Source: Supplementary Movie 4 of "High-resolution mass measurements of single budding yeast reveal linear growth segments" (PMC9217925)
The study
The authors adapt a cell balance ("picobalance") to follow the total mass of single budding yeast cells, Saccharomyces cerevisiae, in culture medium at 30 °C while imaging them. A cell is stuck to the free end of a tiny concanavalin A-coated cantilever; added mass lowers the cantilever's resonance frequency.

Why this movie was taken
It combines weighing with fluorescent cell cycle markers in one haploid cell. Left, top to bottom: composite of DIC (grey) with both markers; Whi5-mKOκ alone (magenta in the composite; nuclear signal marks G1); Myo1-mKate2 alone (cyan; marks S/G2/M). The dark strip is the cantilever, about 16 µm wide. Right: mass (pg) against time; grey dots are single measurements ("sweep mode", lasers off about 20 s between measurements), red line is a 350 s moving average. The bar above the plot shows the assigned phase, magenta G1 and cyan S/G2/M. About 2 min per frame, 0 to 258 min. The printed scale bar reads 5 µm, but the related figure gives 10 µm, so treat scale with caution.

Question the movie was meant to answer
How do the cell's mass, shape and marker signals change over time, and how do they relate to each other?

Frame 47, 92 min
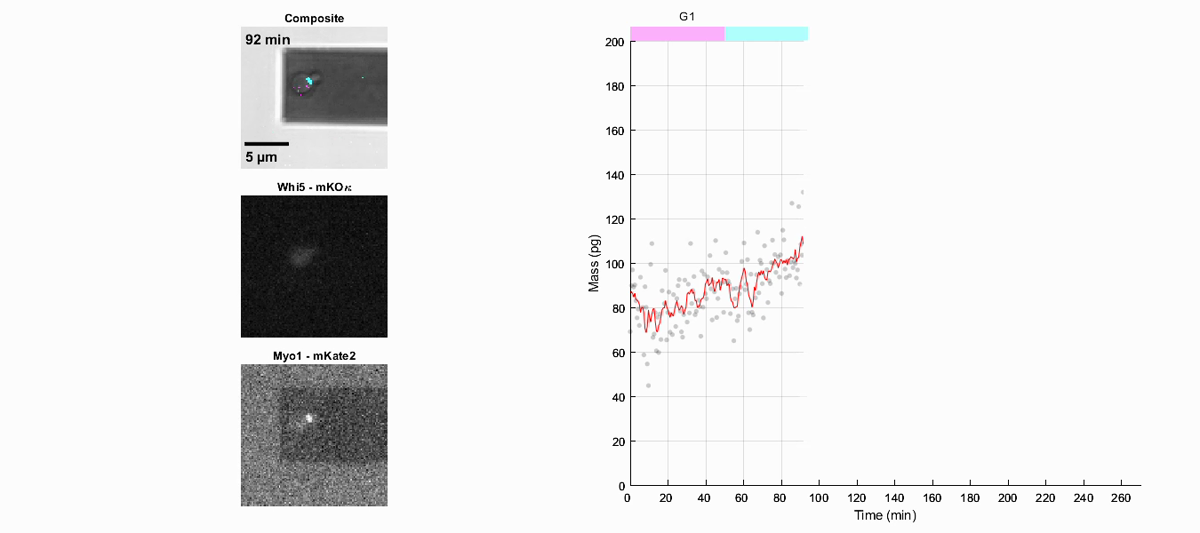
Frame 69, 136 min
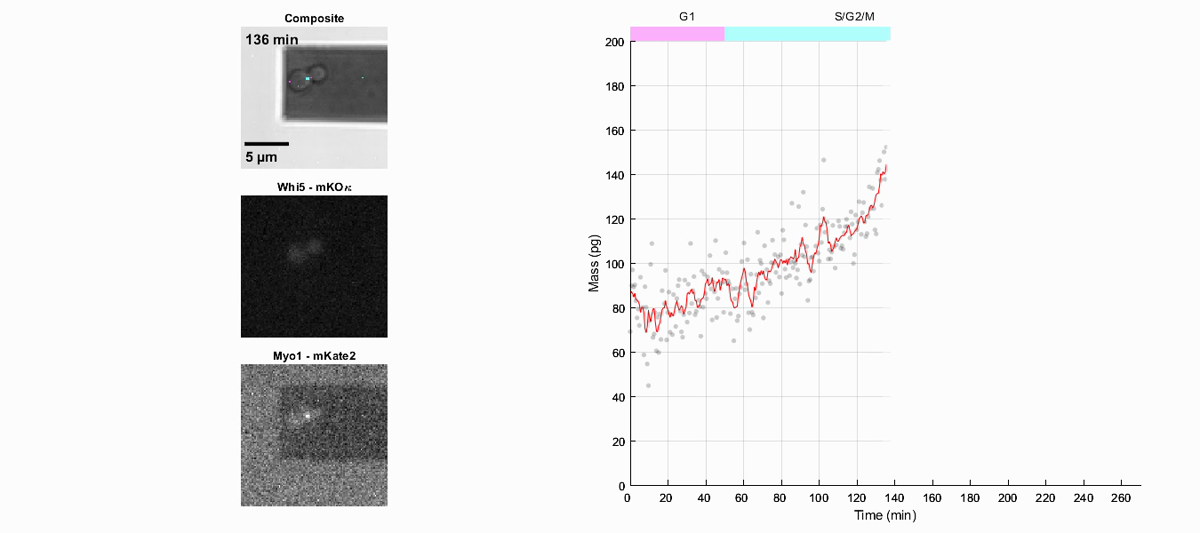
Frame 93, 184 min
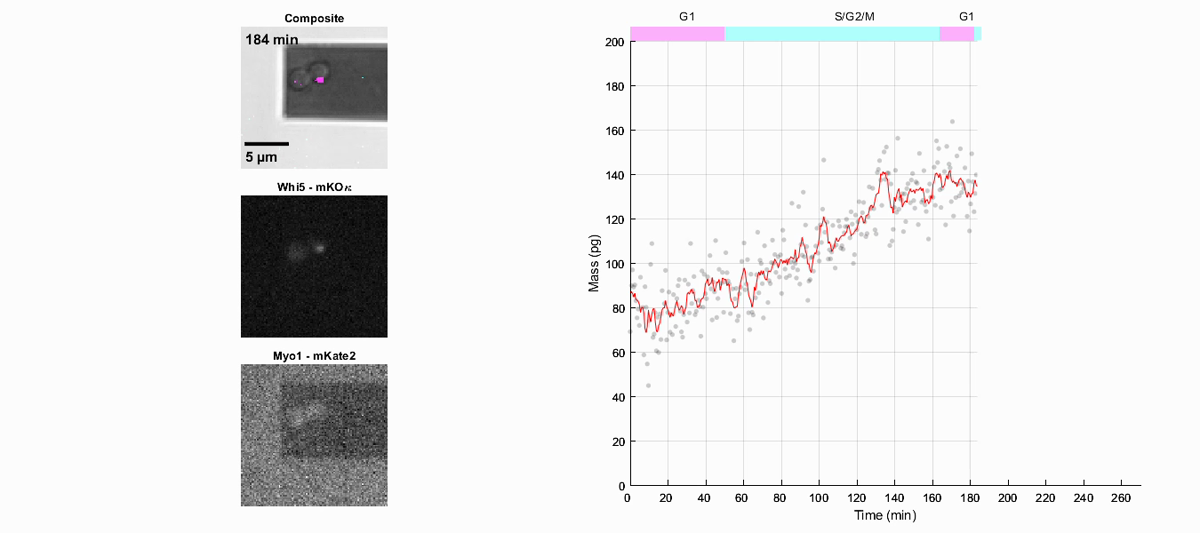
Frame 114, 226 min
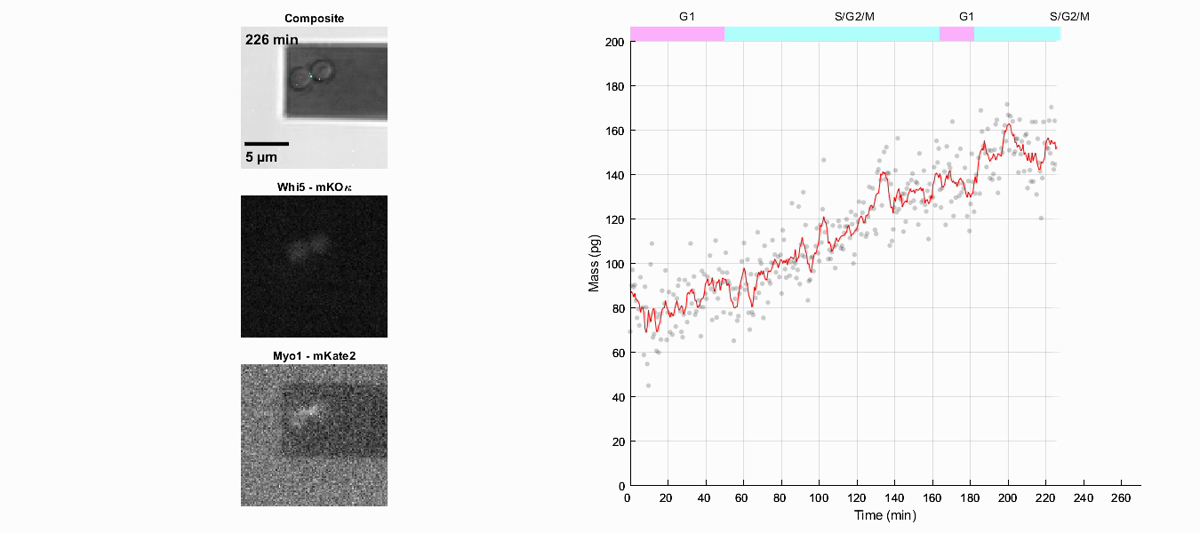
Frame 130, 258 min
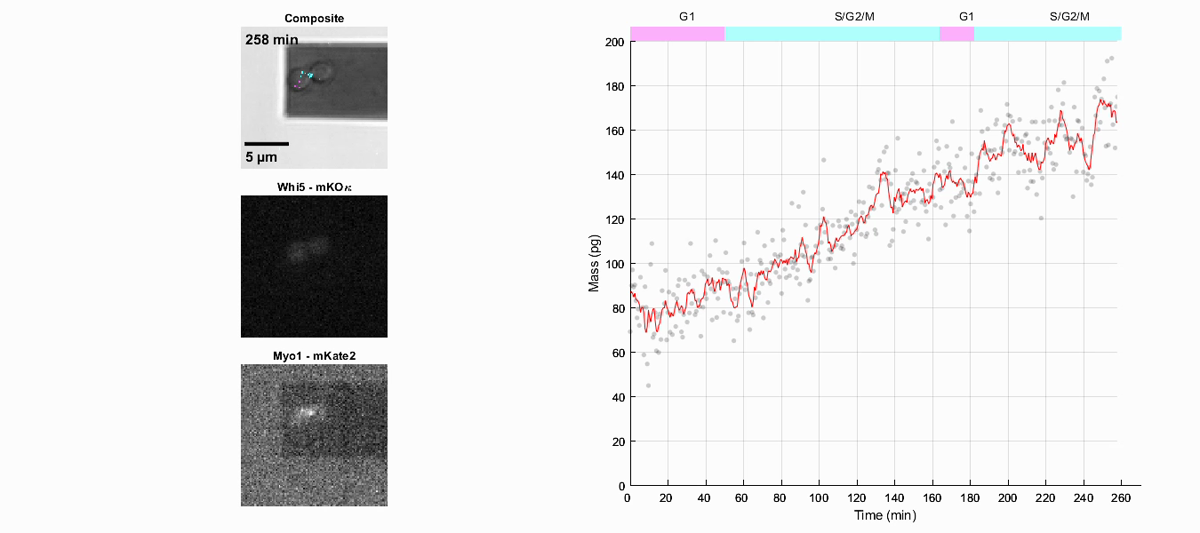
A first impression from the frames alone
Mass gain seems to stall about 25 min before Whi5 re-entry, then resumes with a jump just after the mother's Start. Seen: averaged mass climbs to about 140 pg by 136 min, falls back, then stays near 125-140 pg until about 182 min. It rises to about 150-155 pg by about 190 min and mostly stays high. The flattening begins near 140 min, but Whi5 returns to the nuclei only at 164-166 min and the Myo1 neck signal fades at 168-176 min. If real, the slowdown precedes mitotic exit and falls inside one marker phase. The recovery coincides with loss of the mother's Whi5 spot at 176-182 min. Inference: the secretory or biosynthetic programme may be turned down in late mitosis and restored at Start. Against this, the daughter widened during the interval, single readings scatter by about 14 pg, and a 15-20 pg rise in about 6 min is too fast for growth alone.

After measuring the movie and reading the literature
Apparent pause in yeast weight gain is unproven
In this one cell the apparent pause in weight gain before division, and the jump afterwards, cannot be told apart from the balance's noise, and the bud keeps growing through the supposed pause.

The question is whether a dividing yeast cell stops gaining mass about 25 minutes before Whi5 returns to its nucleus, and restarts when the mother passes Start. The decisive test, many cells aligned on the markers with 3D volume and a long empty-cantilever control, cannot be run here; this is one cell.

The averaged line does have that shape. It peaks near 140 pg at 132-137 min, drops, holds around 130-138 pg to 182 min, then reaches about 149 pg by 186-196 min. Nuclear Whi5 spans about 165-182 min.

But the stall depends on where one starts. The peak is seven readings. Across 384 recovered readings, no model with breaks clearly beats a straight line; within S/G2/M a break at 134 min is the best one, yet the line is still preferred. Scatter is 12 pg and neighbouring readings are correlated. In straight-line simulations with such noise, a stretch as flat as 140-182 min appeared at that place in about one run in seven and somewhere in nearly all; under uncorrelated noise the same place is borderline, about 4%. The paper's own noise figure is 11 pg.

The sequel fails. After Start the slope from 186 to 244 min is 0.01+/-0.08 pg/min, flatter than the stall.

Shape gives a partly independent check. The bud enlarges from 26 to 41 units between 136 and 164 min, at the same rate as before. Total volume growth does ease, modestly before Whi5 re-entry and more at 164-196 min, which counts for a mild slowing around division, but later than claimed and when mass was rising. At 204-216 min volume rises while weighed mass falls. Outlines are flat and weakest under the Whi5 overlay.

Elsewhere, 2 of 4 opened movies plateau near division or the next bud, but none carries Whi5. The other Whi5 cell shown, Fig. 3b, has no clear stall. Among 19 sweep-mode fits in Supplementary Fig. 9, by eye 2 end flat or falling, 5 are single lines and at least 5 end steeper. The panel that is probably this cell breaks near the claimed time, yet still rises at about 0.3 pg/min.

The paper plots this trace in Fig. 3a and says some segments approach zero slope. Work on many cells already reports a late-mitosis dip in growth signalling that recovers in G1 and phase-dependent biosynthesis. Nothing secure is new. I judge the claimed timing and Start-linked recovery to be noise, about 75% likely, with a mild, ordinary slowing around division the main alternative.

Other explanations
1) A real but modest slowing around division, hidden in this noise. For: plateaus in 2 of 4 other movies near division; near-flat fitted volume at 164-196 min and the break points above. Against: the clearest volume slowing follows Whi5 re-entry rather than leading it by 25 min, and there the mass slope is 0.53+/-0.20 pg/min, not low; the Whi5 overlay hides part of the daughter's edge at those times. About 20%; it can coexist with the noise.
2) Secretory or biosynthetic programme turned down in late mitosis and restored at the mother's Start. For: TORC1/PKA ribosome-biogenesis readouts dip near karyokinesis. Against: the bud keeps enlarging, mass does not keep rising after Start, and a roughly 10% mass step with 3% volume change is not growth. The mechanism itself is untested. About 3%.
3) Position effect: the bud lies towards the cantilever base, where added mass counts less, and cell position was measured manually. It moves only gradually inward, so it cannot make peaks or steps. Not quantified; about 2% as main cause.

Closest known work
PMC9217925 (opened, source): same trace; segmental growth including near-zero slopes; no stall tied to Whi5 re-entry.
PMC9658999 (nearest other paper; passages opened): TORC1/PKA activity is maximal in G1 and minimal at budding and late mitosis; its introduction cites growth-rate minima near budding and in mitosis (Cookson 2010, Ferrezuelo 2012; not opened). Same: a late-mitosis dip. Differs: signal localisation in many cells; recovery in G1, not at Start.
PMC9970877 (passages opened): protein synthesis peaks in G1 and in S/G2/M; lipid and wall synthesis peak in S/G2/M; it already cites the picobalance paper for non-monotonic growth. Differs: protein synthesis takes a relatively larger share around mitotic exit, which argues against a general shutdown until Start.
PMC8221806 (abstract only): fission yeast volume growth slows at division with constant biomass synthesis; different species.
Left as new: nothing secure; only the unproven 25-min lead and Start-linked recovery.

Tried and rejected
First dot picking included axis ticks and was cleaned. The first ellipse fit lost the daughter after about 166 min because of the Whi5 overlay; coloured pixels were masked, the fit constrained and outlines checked by eye. Volumes after about 248 min are not relied on. Two knots beat a line by only 1.2 BIC units. Movie 6 (increased laser power) was not opened. Overlapping dots may be undercounted.

